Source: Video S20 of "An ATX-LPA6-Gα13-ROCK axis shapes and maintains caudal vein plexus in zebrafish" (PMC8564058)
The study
The authors use mutants and drugs to test what lysophosphatidic acid (LPA), its producing enzyme ATX, its receptor LPA6 and Rho kinase (ROCK) do in the caudal vein plexus (CVP), a vessel network in the embryonic tail.

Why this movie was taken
A wild-type embryo was given the ATX inhibitor ONO-8430506 at 25 h post fertilization (hpf), then the ROCK inhibitor Rockout at 35.5 hpf (the figure legend says 34 hpf; dose given as 50 or 100 µM). At 36 hpf it was injected near the heart with 500 µM OMPT, a stable LPA6 agonist, mixed with Evans blue. Grey should be endothelial EGFP (fli1:EGFP); red should be Evans blue, tracking the injected solution. Single confocal side view of the tail; by the paper's anatomy, dorsal to ventral: intersegmental vessels, caudal aorta, CVP. Images every 20 s for 5 min. No clock or scale bar in the frames.

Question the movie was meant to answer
With ROCK inhibited, does the shape or size of the tail vessels change after OMPT injection, and if so where and when?

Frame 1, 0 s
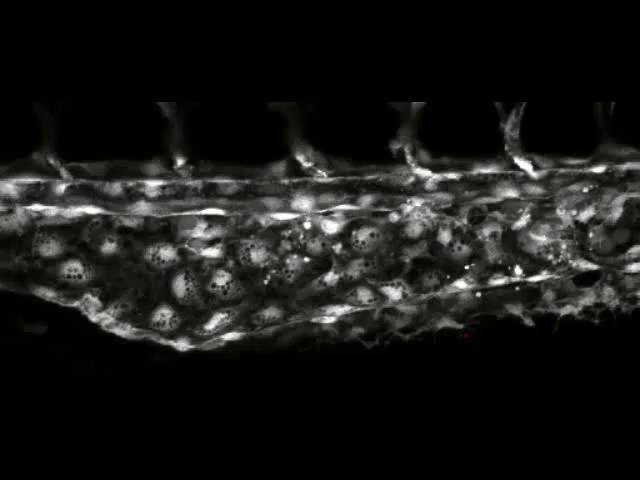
The film shows the tail vasculature of a 36 hpf embryo, outlined by endothelial EGFP: intersegmental vessels join the narrow caudal aorta, and below it lies the caudal vein plexus (CVP), which normally drains blood back to the heart through interconnected channels separated by tissue gaps.

In other work, ATX makes LPA, LPA6 couples through G12/13 to RhoA, and ROCK raises actomyosin tension. Mural cells are sparse in this plexus at this age, so rapid narrowing would probably come from the endothelium itself. Endogenous LPA production has been inhibited here; OMPT now supplies the receptor signal while Rockout blocks ROCK downstream. If LPA6 acts on vessel shape through ROCK, OMPT should change little.

The CVP starts as a deep, open compartment, with widely spaced endothelial cells spread over its wall and few clear gaps dividing it into channels. Bright cell centres, probably nuclei, sit among clusters of round, EGFP-free inclusions, probably vacuoles; drug treatment could contribute, but one frame cannot show that. The ventral wall is continuous, and toward one end a ragged, finely branched margin below it suggests endothelial protrusions. Evans blue fills no vessel; its only speck lies outside the tail, so there is no sign yet that the injected solution has arrived. This is the baseline for calibre.

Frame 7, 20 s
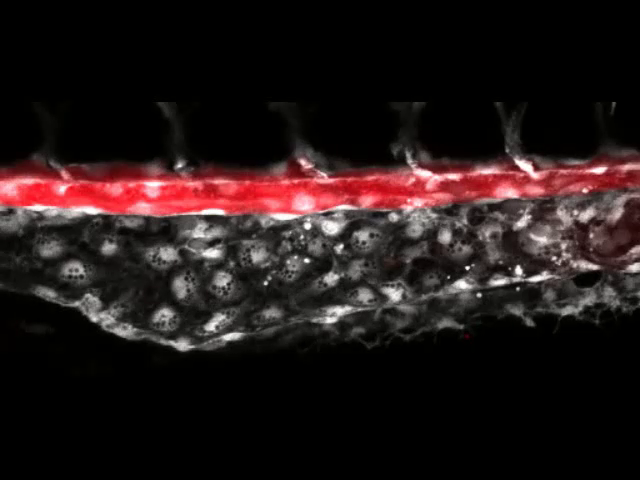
The injected solution has now entered the tail circulation through the caudal aorta. Evans blue fills its lumen along the whole field, strongest at the end away from the tapering plexus and weaker toward the taper, as expected if that end is upstream, nearer the heart. The whole aorta is already dyed in the single new image of this interval, so the entry speed cannot be read.

Most of the CVP is still almost dye-free, but its tapered end has a faint signal. Blood in the tail normally turns from artery to vein caudally, so this is probably the first plasma returning through the plexus. Aortic endothelium has therefore probably met OMPT first, while most CVP cells have had little exposure.

Neither the aorta nor the CVP has visibly changed calibre, and the cell bodies, vacuole-like inclusions and ventral wall keep their positions. For the plexus, this is still too early to count as resistance to OMPT.

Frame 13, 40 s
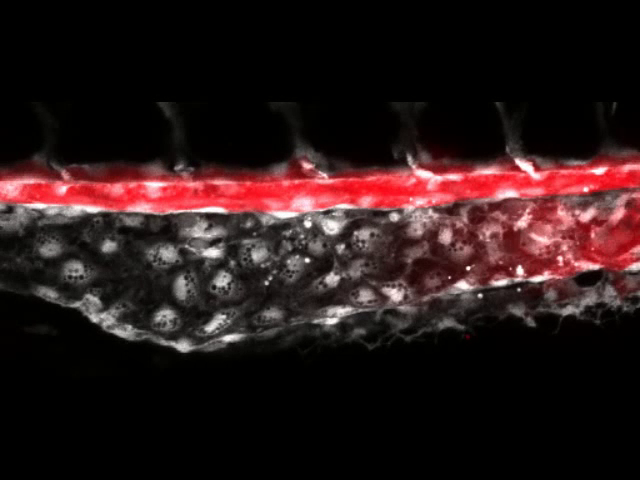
The circulation is now carrying the injected solution back through the CVP, and the first vessel it reached, the caudal aorta, has become slightly narrower. Evans blue has strengthened along the aorta until it is nearly even, and it fills the tapered end of the plexus, fading to almost nothing in the deepest part. This gradient supports the earlier reading that plasma turns from artery to vein caudally and flows back toward the heart. The filling appears as one step between successive images, so its speed cannot be resolved.

Along most of the field the aortic floor and roof have come together by roughly a tenth of the aortic diameter, and less near the taper. This could be a weak early response of the endothelium exposed longest, but one image cannot separate it from the phase of the heartbeat or a small shift in optical plane.

Caudal CVP endothelium has probably met OMPT for no more than about 20 s, the deep region hardly at all, assuming the agonist travels with the dye. The dye-filled part of the plexus shows no clear narrowing yet: its ventral wall and the cell bodies, with their vacuole-like inclusions, hold position. The plexus response remains untested over most of its length.

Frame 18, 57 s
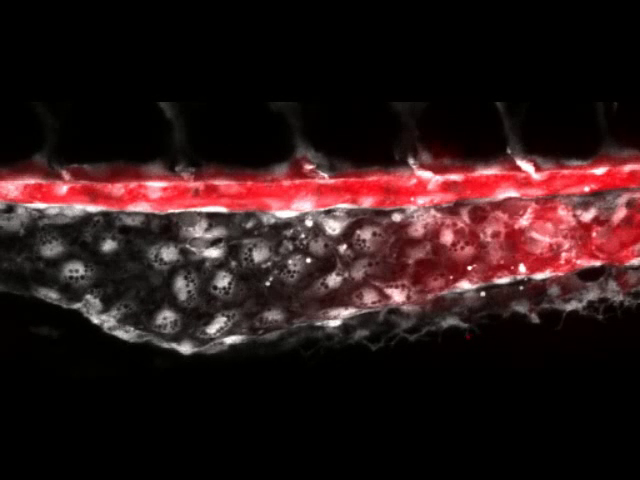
The caudal CVP begins to change shape as returning plasma pushes the injected solution further in. Its ventral wall has moved toward the aorta by about 3–4% of the local depth, while the deep plexus sags outward slightly. Evans blue strengthens in the tapered caudal part and reaches faintly toward the middle, and the deepest part stays nearly dye-free. The advance is one step between images, but it is slower than the filling of the aorta, probably because flow is slower and dyed plasma mixes with undyed plasma in the much larger lumen.

Caudal CVP endothelium has now probably had OMPT for about 20–40 s, and it is the first part of the plexus to move. A step this small could be weak contraction, with plasma displaced into the part still undyed, or tissue tilt. The aorta stays about a tenth narrower than at the start, so its earlier change was not just one phase of the heartbeat. Blocked ROCK may therefore be leaving a partial response, though cell bodies do not yet draw together.

The small round inclusions look darker than the dye around them, which suggests closed vacuoles but cannot prove it where lumen and cell overlap. Most dye stops at the ventral wall, so no obvious leak has opened there.

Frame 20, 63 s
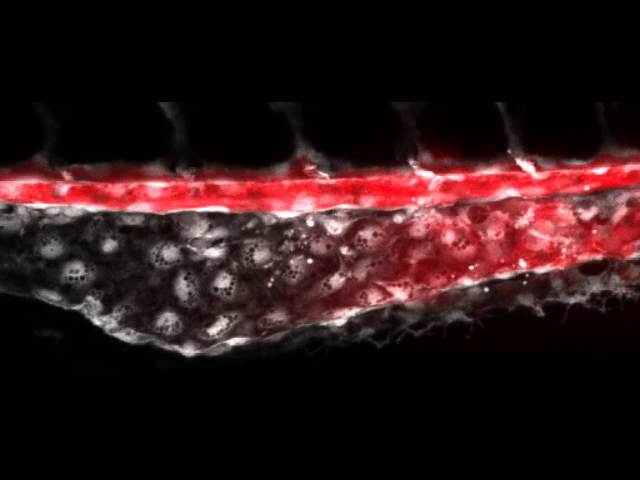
The caudal CVP now becomes clearly shallower as the injected solution fills it. In one step between images, its ventral wall moves toward the aorta by about 5–6% of the local depth, taking the tissue and protrusions beneath it along, so the caudal plexus has lost about a tenth of its starting depth. The nearby aorta hardly moves, so a rigid shift of the whole tail cannot explain it. The step continues the inward movement of the previous image.

The deepest wall moves the other way, and the lumen there is now several percent deeper than at the start. The simplest reading is that the caudal plexus, which met the dye first, is squeezing plasma toward the wide part ahead of it. Weak endothelial tension left by incomplete ROCK block, or driven by another myosin kinase, could do this. Tissue twisting through the optical plane remains possible, because the intersegmental vessels are also fading from view.

Evans blue reaches the middle of the plexus, but deep endothelium still meets little dye. Cell bodies there remain spread, with their inclusions still dark. The aorta stays roughly a tenth narrower than at the start.

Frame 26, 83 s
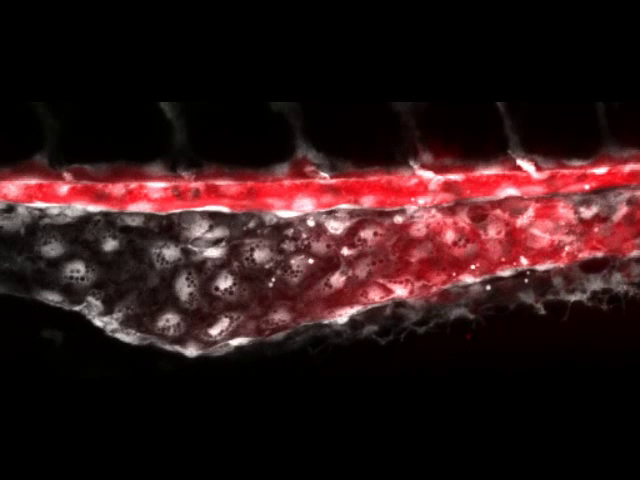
Shallowing of the CVP is spreading heartward from its caudal end, behind the arriving solution. The caudal ventral wall moves another 2–3% of local depth toward the aorta, and the wall of the middle plexus now begins to rise too, while the deepest wall is at its most sagged, about 7% below its starting depth. Evans blue strengthens in the middle in one step between images and tints the deepest part faintly. It reaches farthest along the ventral wall, so flow is probably faster on that side. If OMPT travels with the dye, deep endothelium is only beginning to meet it.

The order matters: the parts dyed first move first, while the undyed part ahead is stretched. That fits weak contraction pushing plasma heartward better than slow drift of the whole tail, although local tilt is not excluded.

Caudal endothelium has probably had OMPT for 40–60 s and has lost about 12% of its local depth, with inner cells following the wall by less. The lumen stays open, and cells are not visibly crowded. The aorta remains 10–15% narrower than at the start. With ROCK blocked there is a response, but so far a modest one.

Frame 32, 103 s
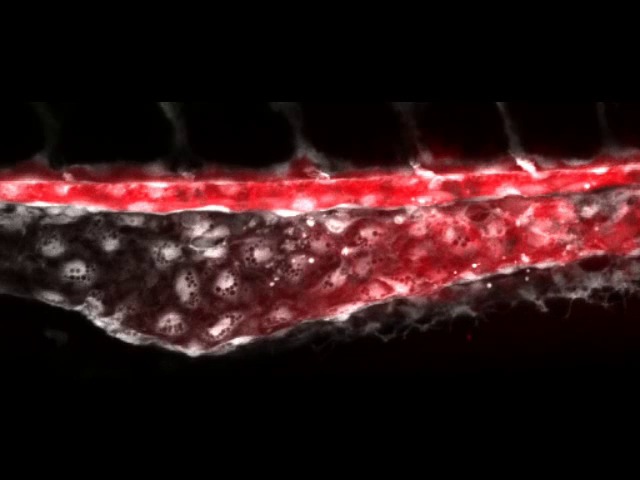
The inward movement of the CVP wall continues to travel heartward as slow venous return carries the injected solution in. In this step the middle plexus moves most, by about 3% of its local depth. The caudal wall still rises but more slowly, and the deepest wall has just stopped sagging and starts to turn back. Evans blue strengthens among the mid-plexus cells and tints the deeper plexus a little more, still reaching farthest along the ventral wall. The heartward side remains weakly dyed, so its cells have probably met little OMPT.

Caudal endothelium has now probably been exposed for 60–80 s and mid-plexus endothelium for about 20–40 s. The wall therefore responds in the order in which dye arrived, with a lag of some tens of seconds, as a local OMPT response would. The deep turn comes while dye is faint there, so a pull passed along the wall could contribute.

Cell bodies stay broadly spread, vacuole-like inclusions remain round, and no new tissue gaps divide the lumen. The aorta stays slightly narrower than at the start, without an abrupt change. This fits a contraction weakened by ROCK block better than either no response or whole-tail drift.

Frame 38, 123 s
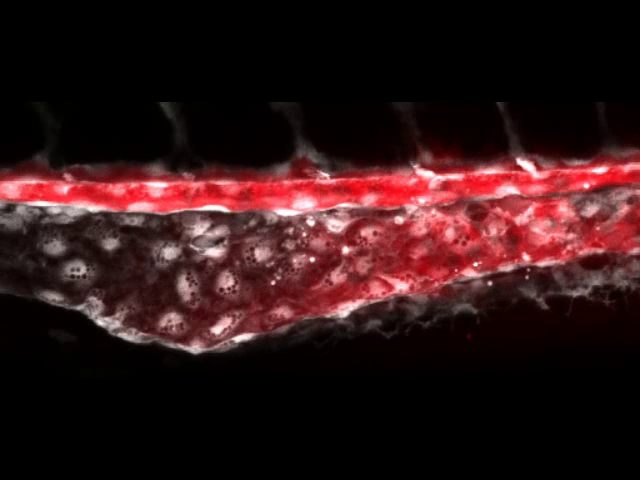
The zone of shallowing has now reached the deep CVP. In this step the deep and middle ventral walls each move toward the aorta by about 2–3% of local depth, the caudal wall moves less, and the wall at the heartward end hardly moves. Evans blue tints the deep part a little more, including faintly its heartward side, while the aorta stays strongly dyed. The deep cells are therefore probably meeting OMPT, but more diluted than caudally.

Caudal endothelium has now probably had the agonist for 80–100 s and is about 15% shallower than at the start; its movement is slowing. Mid-plexus endothelium has had it for about 40–60 s. The shift began caudally, then involved the middle, and now the deep part, so it follows the route of the dye. Slow whole-tail drift or tilt should not move in that order, although a weak pull passed along the wall remains possible.

The lumen stays open, and cells keep their spacing along the vessel. The aorta changes little in this step. The response is slow and partial, as expected if ROCK normally supplies much, but not all, of the tension; only the control can show how fast and strong OMPT would otherwise act.

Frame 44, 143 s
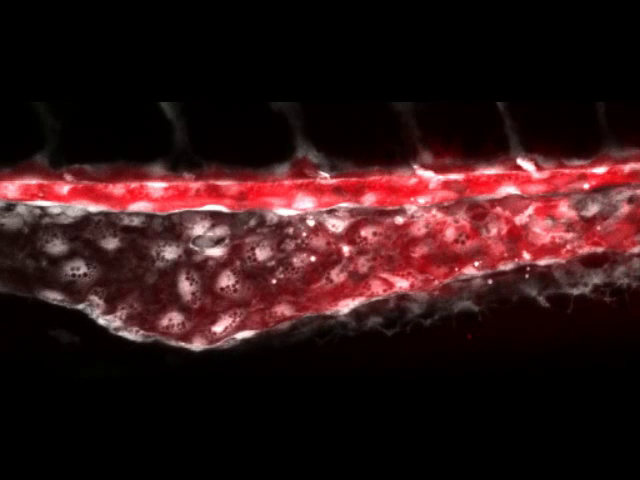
The CVP keeps getting shallower as it takes up the injected solution through slow venous return. Deep and middle walls move toward the aorta by about 2–3% of local depth, the heartward wall starts to follow, and the caudal wall adds only a little. Evans blue strengthens in the mid and deep plexus, again in one step. Ventral cell bodies move with the wall more than those beside the aorta, which argues against the whole tail sliding. The spread from caudal to heartward favours weak residual tension over tilt, though tilt or slight loss of filling could add to it.

Caudal endothelium has now probably had OMPT for 100–120 s, and mid-plexus cells for 60–80 s. They remain spread along the vessel, with round inclusions, and the lumen stays open. One EGFP-bright structure near the aortic side of the deep plexus rearranges into a more closed oval outline; this could be a local cell-shape change or a small shift in focal plane. The aorta stays somewhat narrower than at the start but does not change further here. There is no abrupt collapse, only gradual narrowing, as a weakened ROCK-dependent contraction would give.

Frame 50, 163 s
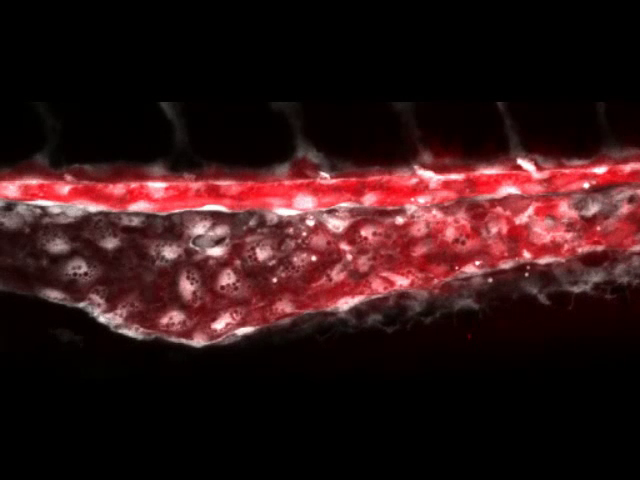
The deep CVP now narrows faster, and its lumen has returned to about its starting depth after the earlier sag. In one step between images, the deepest wall rises by nearly 3% of local depth with the cell bodies beside it, the heartward wall follows by less, and the aorta and the cells next to it hold position. Evans blue strengthens around the deep cells, but the heartward end stays weakly dyed.

Caudal endothelium has now probably had OMPT for 120–140 s and is almost a fifth shallower than at the start, moving only slowly now. The middle is also shallower. Ventral cells are being brought closer to those at mid-depth, so cells do draw together, but from ventral to dorsal rather than along the vessel. A few deep cells change outline, one looking narrower and another revealing dark inclusions within its bright body; a shift in optical plane would explain this as well as cell shortening. The oval structure keeps its closed outline, so its earlier change was not a brief pulse.

The lumen stays single and open. Sustained narrowing that travels in the order of dye arrival fits weak residual contraction best, with lost filling or tilt as possible additions. Its slowness fits blocked ROCK.

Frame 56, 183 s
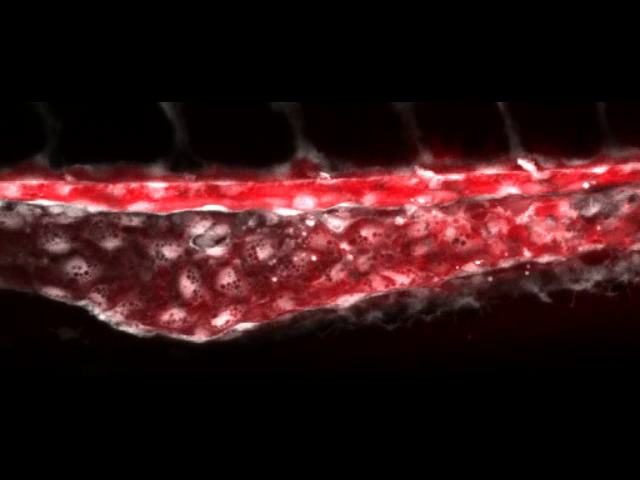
The deep plexus makes its largest step yet, becoming shallower than at the start while remaining one open lumen. The deepest ventral wall moves toward the aorta by roughly 3% of the local depth. Ventral cell bodies move a little less, mid-depth cells less again, and cells beside the aorta hardly at all. Spacing along the vessel stays the same, so the shortening is mainly dorsoventral. Tension around the vessel wall would produce this gradient; slight loss of filling or the tail rolling about its long axis could resemble it, and one side view cannot fully separate them.

Evans blue deepens around the deep cells, but the heartward end stays weakly dyed. Caudal endothelium has probably had OMPT for 140–160 s and moves little in this step, because most of its shortening has already happened: it is nearly a fifth shallower than at the start, against only a few percent here. The wall movement has thus passed from the part dyed first to the part dyed later, which supports a locally triggered, weak contraction.

Cells keep their spacing along the vessel, and the aorta is steady at its slightly reduced calibre. There is still no abrupt closure, which fits blocked ROCK slowing and limiting the response.

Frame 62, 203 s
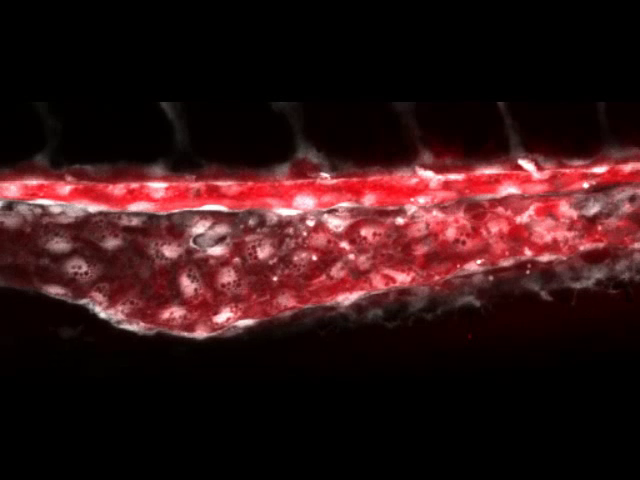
The plexus loses more depth but stays a single open, perfused lumen. In one step between images, the deepest ventral wall again moves toward the aorta by roughly 3% of the local depth. Ventral cell bodies follow by less, and cells beside the aorta hardly move. The heartward wall, last to be dyed, now also rises by about 2%. Evans blue deepens around these cells, so slow venous return is probably giving deep and heartward endothelium more OMPT.

Movement here coincides with stronger dye, while the caudal wall, probably exposed for 160–180 s and already about a fifth shallower than at the start, adds little. A weak contraction that starts some tens of seconds after local exposure and then slows would give this sequence. Several deep cell bodies look smaller or less crisp while their vacuole-like inclusions stay in place, so the wall is probably also shifting through the optical plane, and tilt or lost filling may add to the measured shortening.

Ventral cells now lie closer to those at mid-depth, but no gaps divide the lumen. The aorta is 10–20% narrower than at the start and steady. Slow, partial narrowing rather than abrupt closure is consistent with blocked ROCK.

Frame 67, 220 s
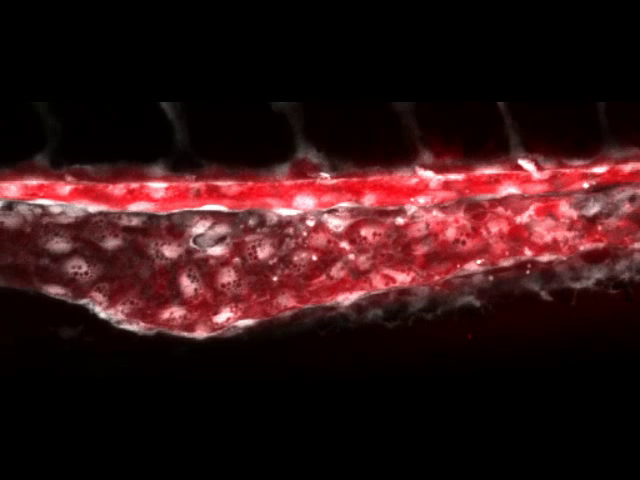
No visible change in the system: the plexus wall, the endothelial cell bodies with their vacuole-like inclusions, the aorta and the Evans blue distribution are all the same as at 203 s. With one image every 20 s, this is most likely the same exposure still on display. It therefore does not show that the plexus has stopped getting shallower or that venous return has paused, and it adds no time to the response.

The reading stays where it was. The wall has moved toward the aorta first caudally, then in the middle, then in the deep plexus, in the order of dye arrival, so a weak contraction is the simplest explanation, with lost filling and tail tilt as possible additions. The next new image can show whether the deep wall keeps moving while the aorta and the cells beside it stay put.

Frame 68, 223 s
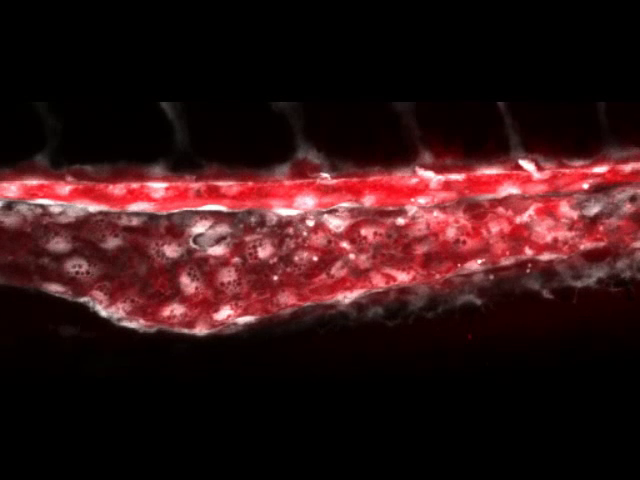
The plexus loses depth again without closing or dividing, so the pause at 220 s was only a repeated exposure. In one step, the deepest ventral wall moves toward the aorta by another 2–3% of local depth. Ventral cell bodies follow by less, mid-depth cells barely move, and cells beside the aorta, like the aortic wall, stay put. The last three steps together have taken about 8% of the depth here, too much for noise. Cell spacing along the vessel is unchanged, so ventral cells approach those at mid-depth without being drawn together in every direction.

Evans blue deepens around the deep cells, which are therefore probably meeting more OMPT. Caudal endothelium has probably had it for 180–200 s, and its wall now adds little per image because it has already lost about a fifth of its depth. Both regions fit the same weak response, begun earlier where dye came earlier; lost filling or tail roll could add to it. Slow, partial shallowing without abrupt narrowing is what a contraction deprived of most ROCK activity should look like.

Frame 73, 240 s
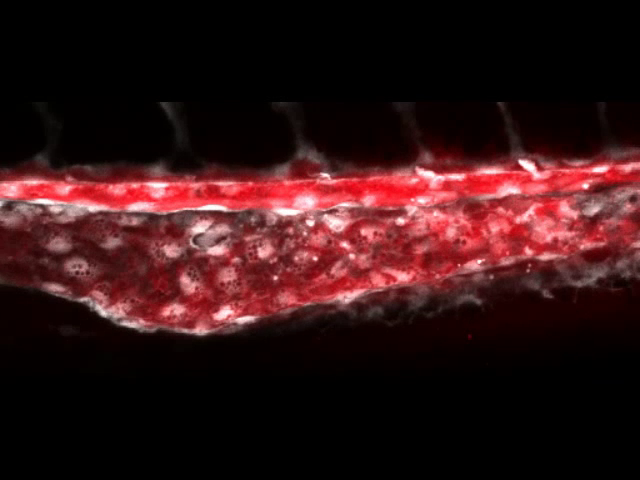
The system did not visibly change. The ventral plexus wall, the spread endothelial cells with their vacuole-like inclusions, the aorta and the Evans blue gradient all match 223 s. At one image every 20 s this is most likely the same exposure still on display, so it says nothing about whether the shallowing or the slow venous return has paused, and it adds no OMPT exposure time.

The evidence therefore stands where it did. The plexus has become shallower, most of all caudally where dye arrived first, but remains a single open lumen, and the aorta is only slightly narrower than at the start. That fits a response weakened by ROCK block, with lost filling and tail roll still possible contributors.

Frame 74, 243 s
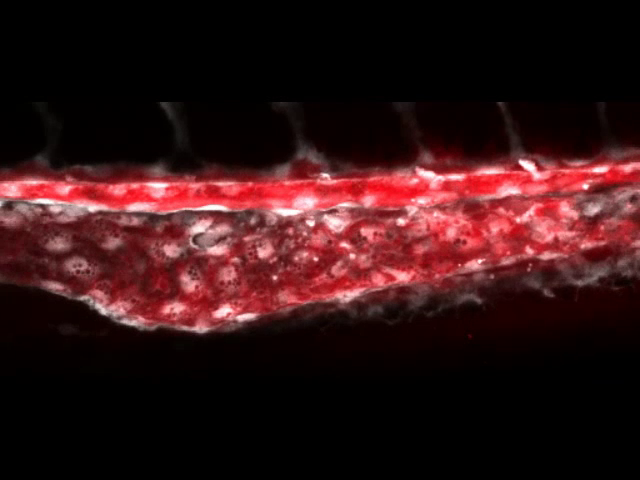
The plexus becomes slightly shallower again while staying one open lumen, so the 240 s frame was a repeated exposure. In one step, the deepest ventral wall moves toward the aorta by about 2% of local depth. Ventral cell bodies follow by a little less, and the oval structure and the aortic wall stay put. Cell spacing along the vessel is kept. The deep plexus is now about a tenth shallower than at the start, and the caudal plexus more than a fifth.

Evans blue deepens a little more around the deep cells, yet the wall moves more slowly than a minute ago. The caudal wall slowed in the same way while it was strongly dyed, so the response probably limits itself, or the wall meets resistance, rather than tracking dye concentration. Two deep cells show a different pattern of vacuole-like inclusions, probably because different levels of those cells have come into the optical plane, so tilt or lost filling may contribute.

Caudal endothelium has now probably had OMPT for 200–220 s without closing its lumen. A slow, partial narrowing still fits blocked ROCK.

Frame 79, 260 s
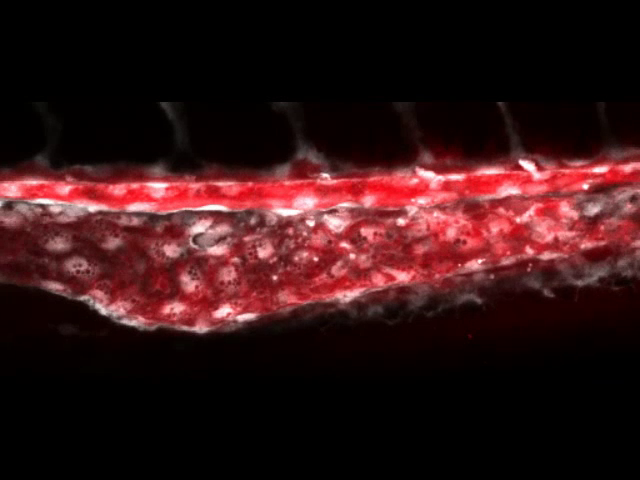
The system did not visibly change. The deep and caudal ventral walls, the spread endothelial cells with their vacuole-like inclusions, the aorta and the Evans blue gradient all match 243 s. With one image every 20 s, this is most likely the same exposure still on display, so it cannot show that the shallowing or the slow venous return has stopped, and it adds no OMPT exposure time.

The reading therefore stays as it was. The deep plexus has lost about a tenth of its depth and the caudal plexus more than a fifth, over several steps, but it remains one open lumen. That gradual, partial change fits a contraction weakened by blocked ROCK, while lost filling and tail roll could still contribute.

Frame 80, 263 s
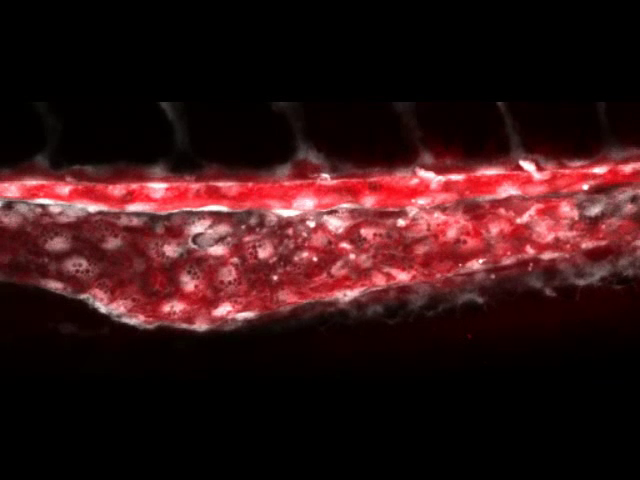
The plexus becomes slightly shallower again and stays one open lumen, so the 260 s frame was a repeated exposure. In one step, the deepest ventral wall moves toward the aorta by a little under 2% of local depth, much like the step before and less than a minute or so ago. The ventral cell bodies follow, while the oval structure and mid-depth cells barely move. Evans blue deepens slightly around the deep cells, so the movement is slowing although exposure is not falling. One ventral cell now shows more dark inclusions within its bright body, as expected if the wall also shifts through the optical plane.

Some inclusions in the deep cells are tinted with dye much like the lumen around them. Overlying dyed plasma could explain the tint, so it does not settle whether they are closed vacuoles.

Caudal endothelium has probably had OMPT for 220–240 s. It is nearly a quarter shallower than at the start but has not closed its lumen, which fits a partial response with ROCK blocked.

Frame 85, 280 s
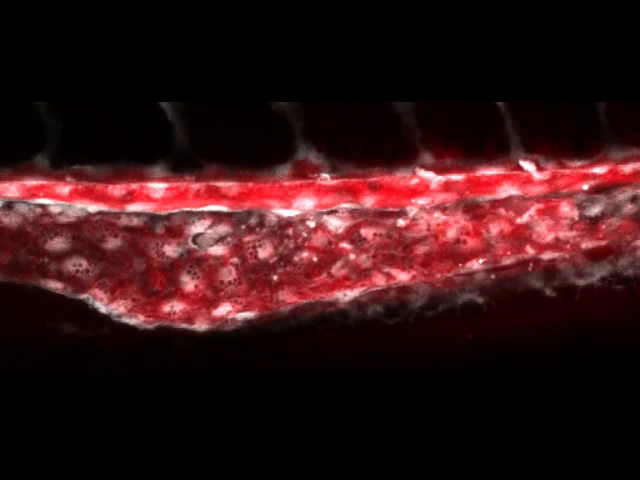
The system did not visibly change. The caudal and deep ventral walls, the protrusions beneath them, the spread endothelial cells, the aorta and the Evans blue gradient all match 263 s. With one image every 20 s, this is most likely the same exposure still on display. It cannot show whether the slowing of the wall is heading to a plateau, and it adds no OMPT exposure time.

The reading stays as it was: the deep plexus has lost somewhat over a tenth of its depth and the caudal plexus nearly a quarter, in small steps, yet it remains one open, perfused lumen. That fits ROCK being needed for fast, strong narrowing, with a weaker response left when it is blocked; lost filling and tail roll may add to it.

